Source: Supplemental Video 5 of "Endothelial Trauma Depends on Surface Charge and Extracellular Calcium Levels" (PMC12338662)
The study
The authors expose endothelial cells to extracellular histones, proteins released in trauma and sepsis, and test how calcium and membrane surface charge affect the injury. They film calcium signals and plasma membranes in live cells.

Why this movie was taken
It belongs to the ionomycin comparison set. Ionomycin (10 µM in the methods) is a calcium ionophore used to load cells with calcium. The cells are a cultured human endothelial monolayer (EA.hy926 in the methods) labelled with FM1-43, a dye that fluoresces when inserted in lipid bilayers. It normally does not cross intact membranes, but can stain internal membranes of damaged or permeabilised cells. Top: full field in grey, about 490 µm wide, drawn in tilted perspective, with a white box. Bottom: the boxed region enlarged (about 70-97 µm wide) in black-blue-green-white, apparently dye intensity; no colour key is given. 30 min recording, played at 96x; no printed clock. The scale bar length is not given.

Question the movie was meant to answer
How do the plasma membrane, cell shape and dye distribution change over time after ionomycin?

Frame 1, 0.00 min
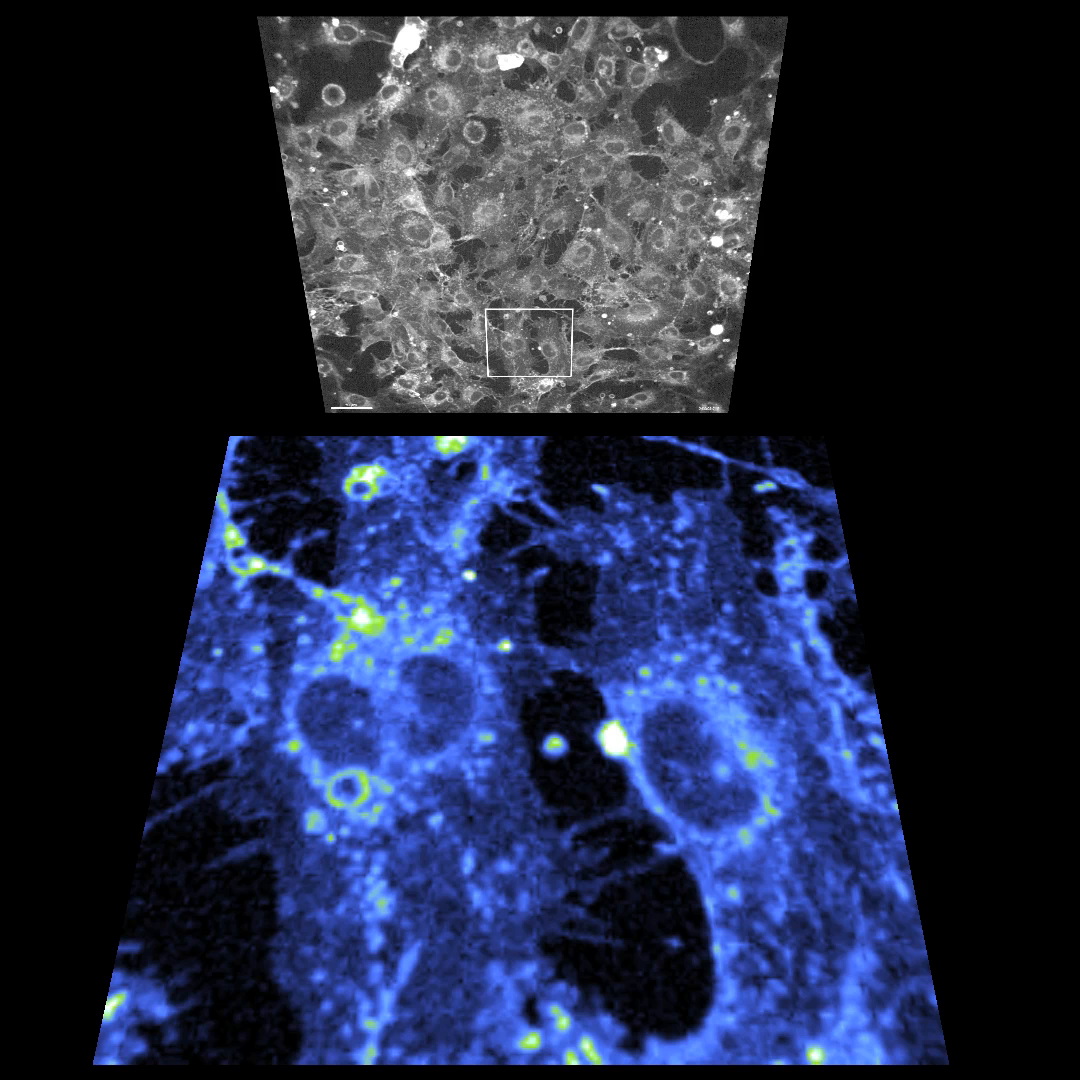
These endothelial cells form a thin sheet that in a vessel would line the wall and hold plasma in, a barrier that depends on spread cell bodies, intact junctions and a sealed plasma membrane. Resting cells keep cytosolic calcium about ten-thousandfold below the outside level. Ionomycin carries calcium down that gradient, and in other cells such a load drives actomyosin contraction, lipid scrambling, calpain cleavage of the cortex, blebbing and exocytosis. FM1-43 will report where lipid is accessible, so the test is whether the membrane keeps its shape and keeps dye out of the interior.

At this moment most cells are still flat and spread, with oval nuclei standing out as dim areas in stained cytoplasm. The sheet is not perfectly closed: cells in the enlarged region border open gaps, crossed by thin processes that are probably filopodia or retraction fibres. Some dye is already inside, as bright puncta around the nuclei and a ring-shaped vacuole beside a closely paired set of nuclei (one binucleate cell or two abutting cells). Endocytosis of labelled membrane could explain this, though early permeability cannot be excluded. A few rounded, very bright cells or debris probably were damaged beforehand. The frame does not show whether ionomycin has already acted.

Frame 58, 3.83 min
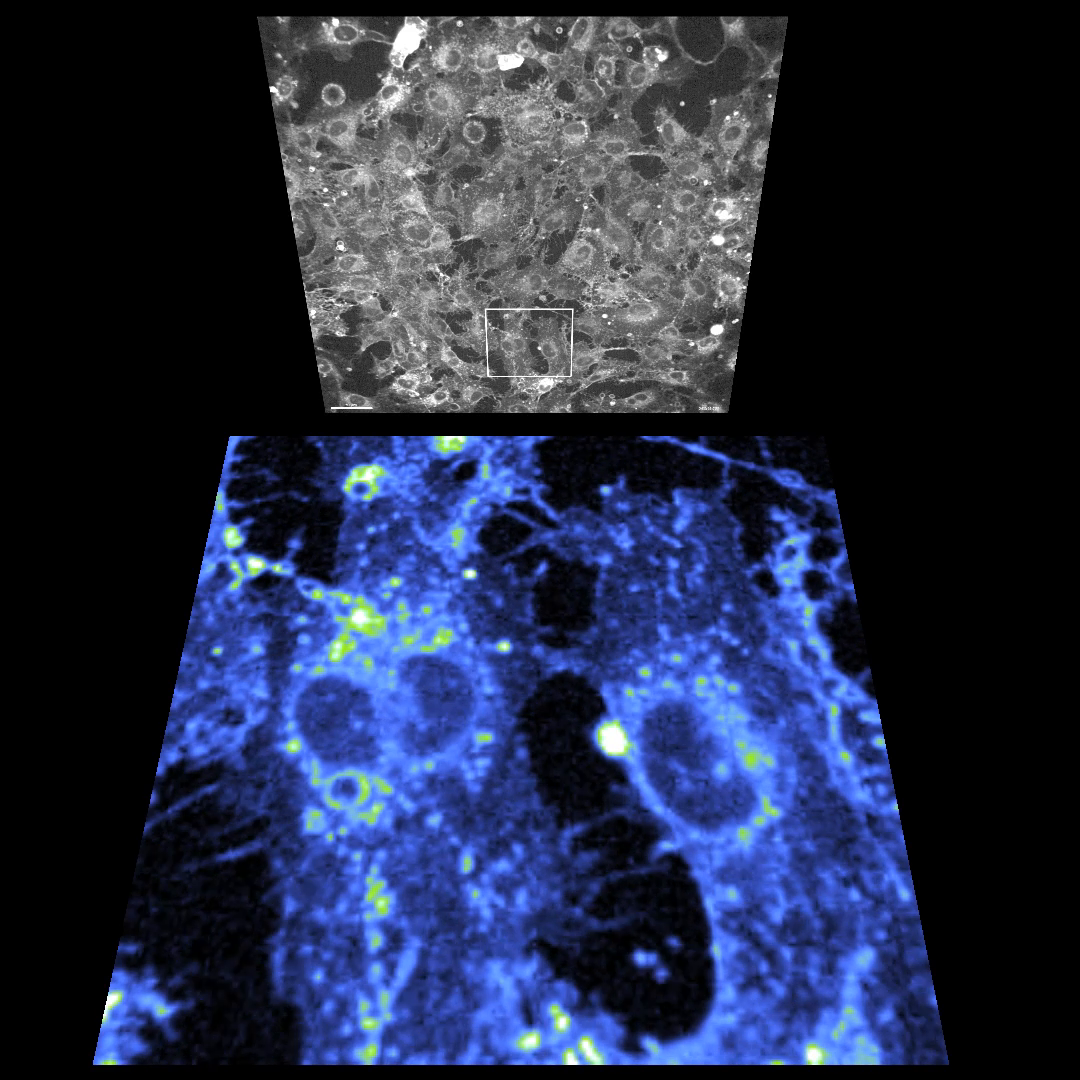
The endothelial cells keep their spread shape and a selective barrier to dye over these first four minutes, but some of them already start to bleb. Elsewhere in the sheet the plasma membrane lifts into dye-outlined rings with dim interiors: one about 10 µm wide forms over a flat cell from about 2 min, and another bulges from a cell edge into a gap. The membrane probably detaches locally from its actin cortex and fills under cell pressure. Ionomycin is therefore probably acting already, although the movie has no calcium signal and no untreated sheet.

In the two enlarged cells, labelled membrane slowly builds up inside. The beaded row extending from the paired nuclei brightens step by step, and more spots appear around the ring-shaped vacuole, while the nuclei stay dim and the cytoplasm does not flood. That favours endocytosis over general permeabilisation, although slow dye loading into existing organelles could look similar. The strand reaching the paired nuclei becomes thinner and less continuous, probably through local retraction. The large gaps keep nearly the same outlines.

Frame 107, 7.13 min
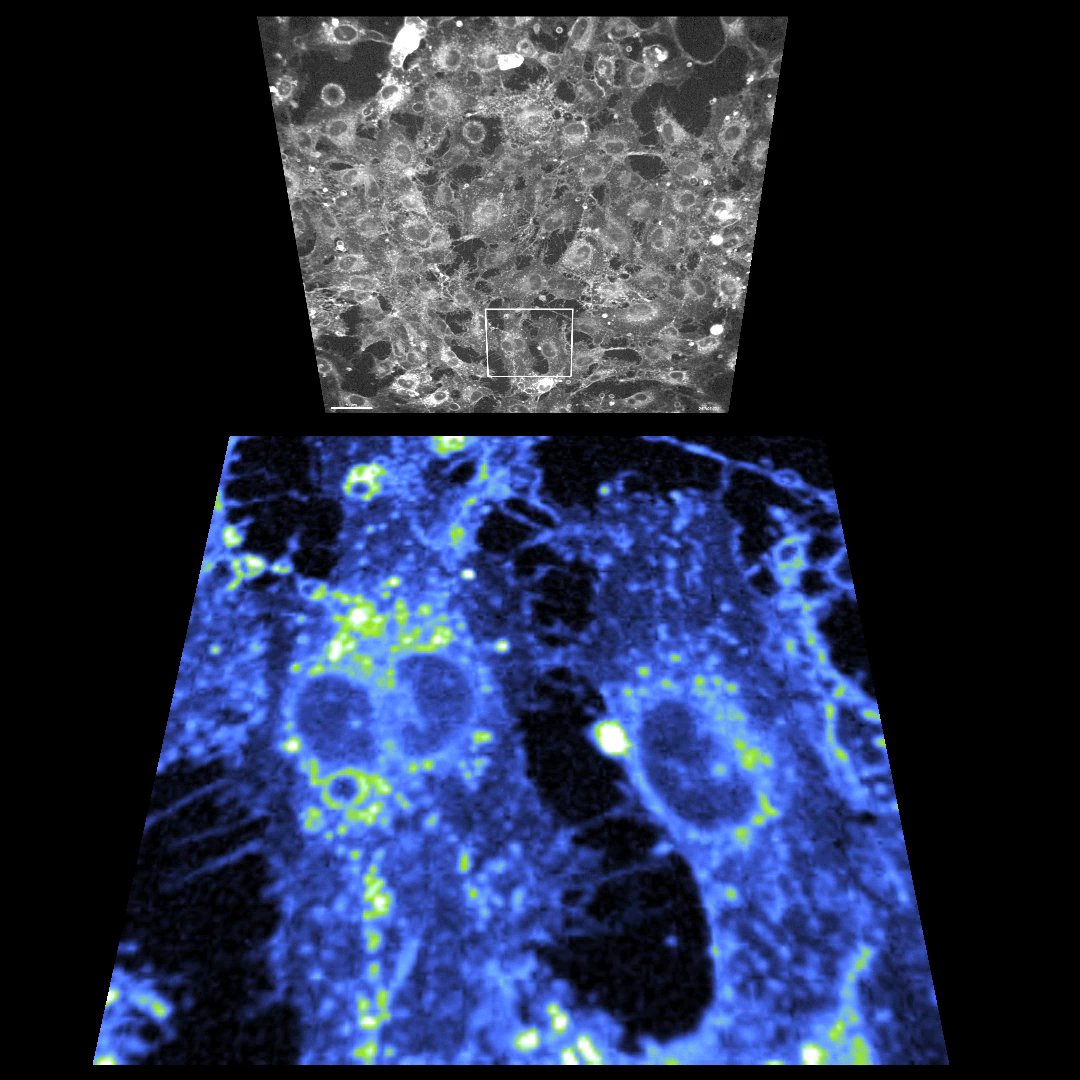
Endothelial cells across the sheet go on blebbing, and the enlarged cells begin to fray at their thinnest margins. New rings with dim interiors become visible over flat cells, and the earlier ones gain a complete, brighter outline without collapsing. Beside the neighbour's far edge, the dye-stained boundary also curves and brightens around what may be another bleb. In colorectal cancer cells a calcium ionophore prolongs bleb expansion and enlarges blebs [PMC7817837], so a calcium load that keeps the cortex from re-forming is a plausible cause here.

In the cell with the paired nuclei, FM1-43 rises gradually, mainly where puncta were already present: the juxtanuclear cluster and the spots around the ring-shaped vacuole. The nuclei stay dim relative to their surroundings, which still fits endocytic membrane better than a sudden breach; slow leak into existing organelles remains possible. At the gap beside these nuclei, the once-smooth cell edge turns jagged from about 5.5 min, and fine strands appear at the margin of the small opening above, which does not clearly widen. Local retraction leaving tethers probably explains this, although new filopodia could look similar. Both cell bodies stay spread.

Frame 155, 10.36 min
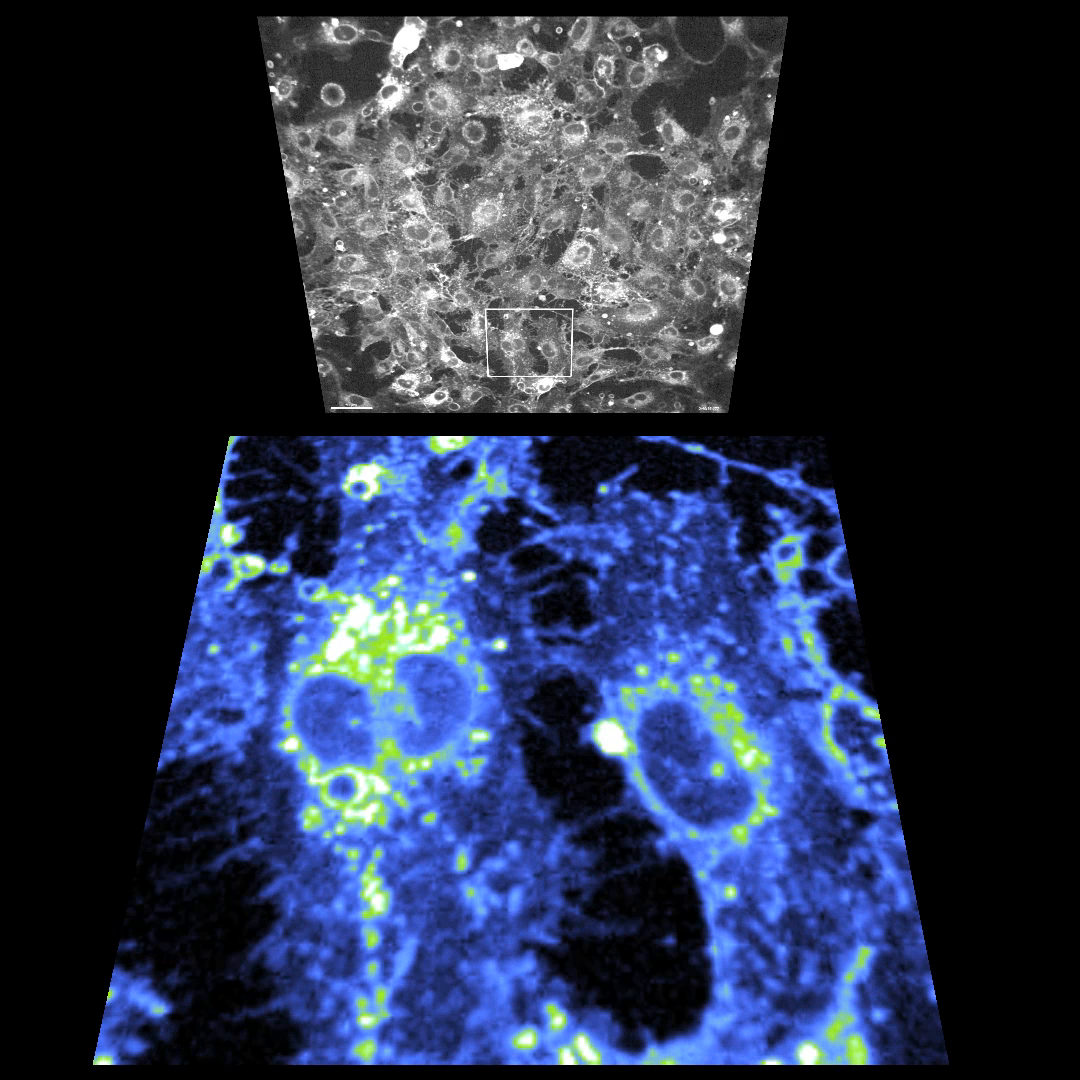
The endothelial cells now concentrate labelled membrane beside their nuclei faster than elsewhere. Above the paired nuclei, FM1-43 puncta crowd into a nearly continuous cluster, the membranes around the ring-shaped vacuole intensify, and puncta beside the neighbour's nucleus brighten too; many cells across the sheet show the same perinuclear gain. The beaded row has stopped changing. This unequal gain probably reflects endosomes converging on the juxtanuclear recycling, lysosomal or Golgi region. Dye leaking through a slightly permeable membrane into those organelles remains possible: the cleft between the paired nuclei brightens clearly and the nuclei themselves become slightly brighter, while the neighbour's nucleus barely changes. No cell shows an abrupt breach.

Blebs meanwhile persist across the sheet. One over a flat cell becomes a complete ring about 14 µm wide, and the curved membrane beside the neighbour rounds up further. They show no retraction, which suggests the cortex beneath them is not rebuilding, though actin is not labelled. Cell edges beside both large gaps grow spikier, and a small opening appears at the neighbour's far border. Cell bodies stay spread.

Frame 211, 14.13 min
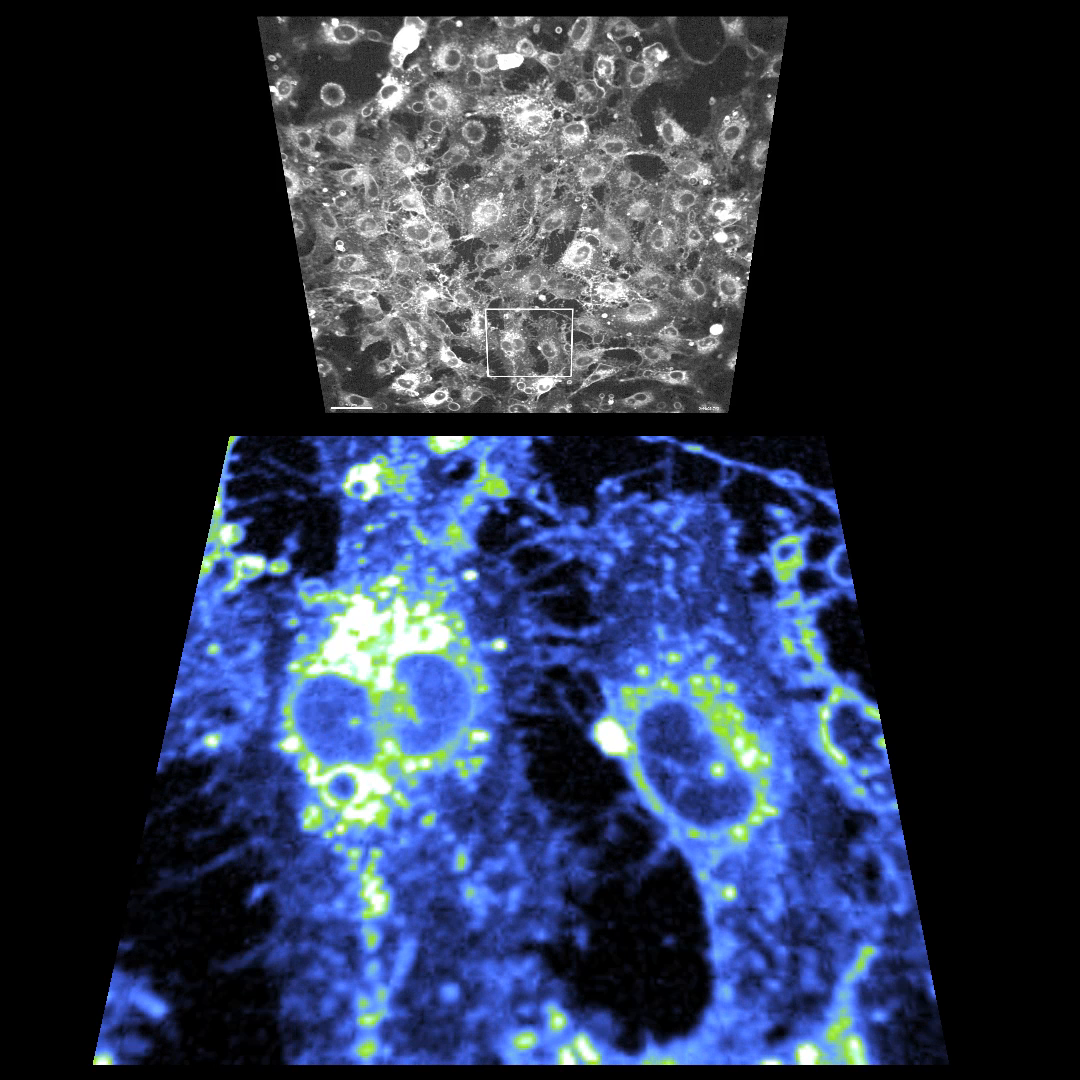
The endothelial cells continue to load dye into internal membranes, and the cell with the paired nuclei does so most strongly. Its FM1-43 puncta above the nuclei merge into an almost solid cluster that extends down into the cleft between them, while the membranes around the ring-shaped vacuole also brighten. The neighbour's perinuclear puncta gain less, so loading varies between cells. The paired nuclei keep brightening slightly and are more clearly rimmed. This could be dye reaching the nuclear envelope and ER, which makes slow leakage more plausible, but out-of-focus light from the bright cluster could also contribute. The gradual rise still argues against abrupt rupture.

The contact between this cell and its neighbour is thinning: the sheet of membrane separating the upper openings breaks up into strands, and the margin of the lower gap becomes more ragged. Lamellar retraction that leaves adhesive tethers probably explains this. The two cell bodies stay spread, but blebbing in the sheet goes on: a new ring swells to about 8 µm beside another cell, older rings persist, and the round profile beside the neighbour is now clearly outlined.

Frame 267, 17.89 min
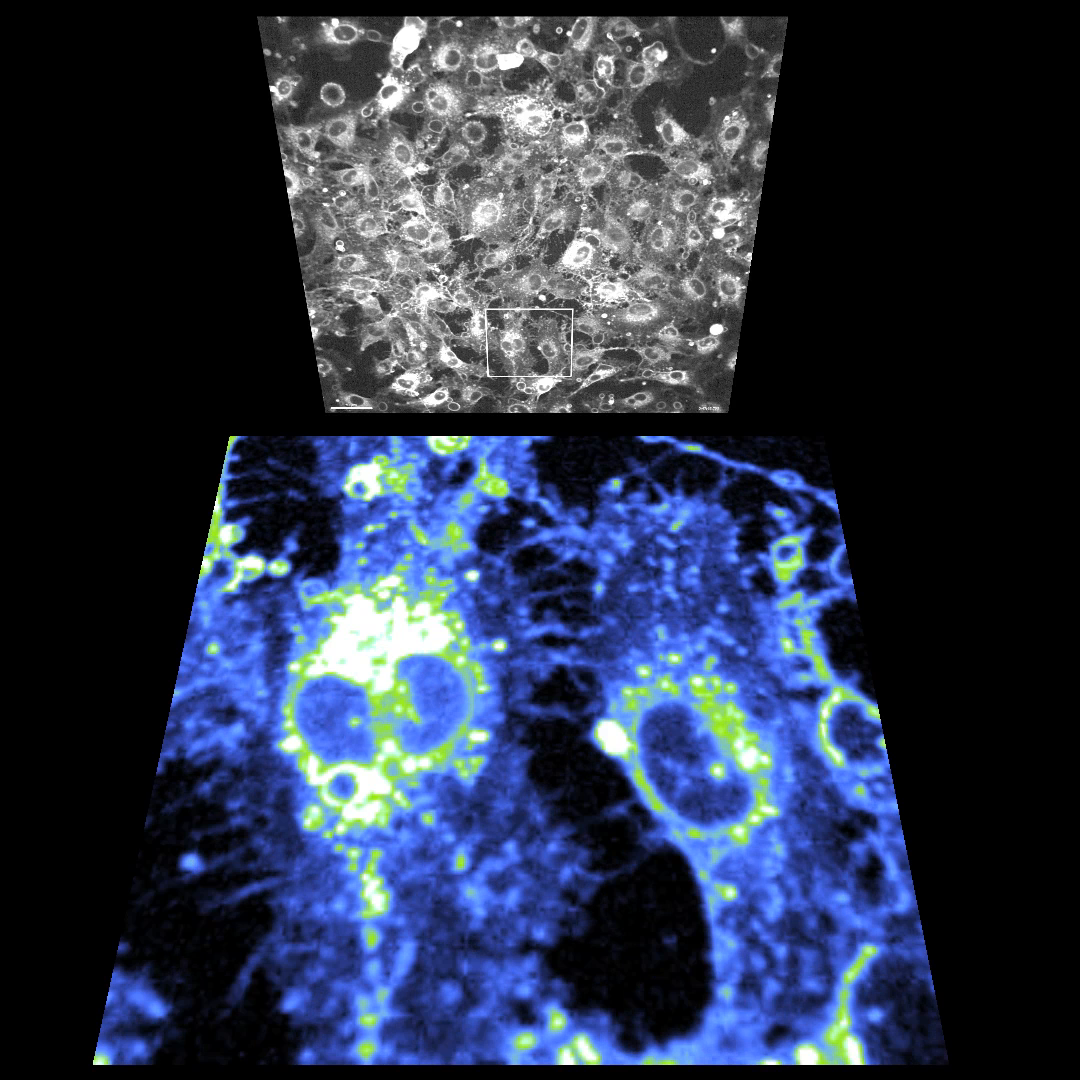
The cell with the paired nuclei keeps filling its internal membranes with dye, and these probably include membranes at the nuclear surface. Its juxtanuclear cluster is an almost solid mass, so saturated that further gain there is hard to judge. The cleft between the nuclei brightens step by step, and the rim of one nucleus sharpens. FM1-43 is probably reaching nuclear envelope or ER membranes, which ordinary endocytosis does not readily explain, so slow leakage gains some weight. Glare from the cluster could still contribute to the slight nuclear haze. The neighbour's perinuclear puncta gain only a little and its nucleus stays darker, so any permeability change differs between cells and remains gradual.

The contact between these two cells keeps opening: the thin lamella between the strands clears into distinct dark windows, while several strands still bridge them, probably retraction fibres under actomyosin tension.

Blebs elsewhere grow over minutes: one widens from about 8 to 12 µm, and another starts to emerge from a cell at the edge of a large gap. The round profile beside the neighbour persists with a brighter outline. Both enlarged cell bodies stay spread.

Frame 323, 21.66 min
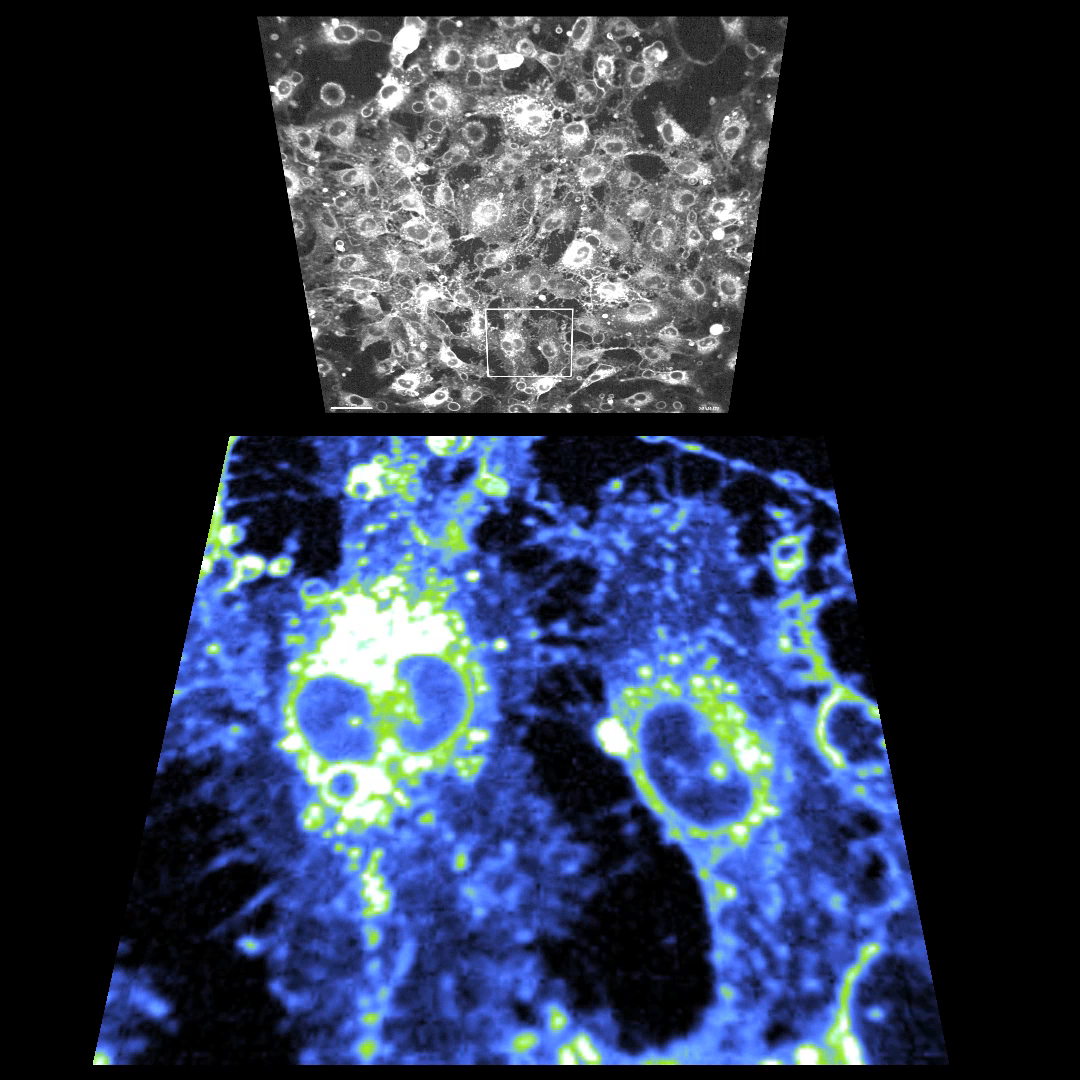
The two neighbouring endothelial cells are now losing the tethers that still joined them. Several strands thin and break or withdraw, and those separating the lower gap from the opening above it largely disappear, so the two spaces become one continuous cleft beside the neighbour's nucleus. Fewer fine processes also cross the gap on the other side of the paired nuclei. This fits continued retraction, probably with adhesions failing under actomyosin tension; cortical proteolysis could contribute, but neither is measured. Both cell bodies stay spread.

Elsewhere, blebs still form and swell slowly: one at the edge of a large gap grows from about 7 to 10 µm, another rises from a bright rounded cell or fragment, and a small ring appears apart from any visible cell body, either a bleb cut above its base or a released vesicle. None of the blebs followed retracts.

In the cell with the paired nuclei, FM1-43 keeps rising slowly: the last dim spaces in its juxtanuclear cluster fill, and the nuclear interiors brighten slightly. That adds modest weight to slow leakage, although out-of-focus light remains an alternative. The neighbour's nucleus stays darker and its puncta gain little, with no sudden breach.

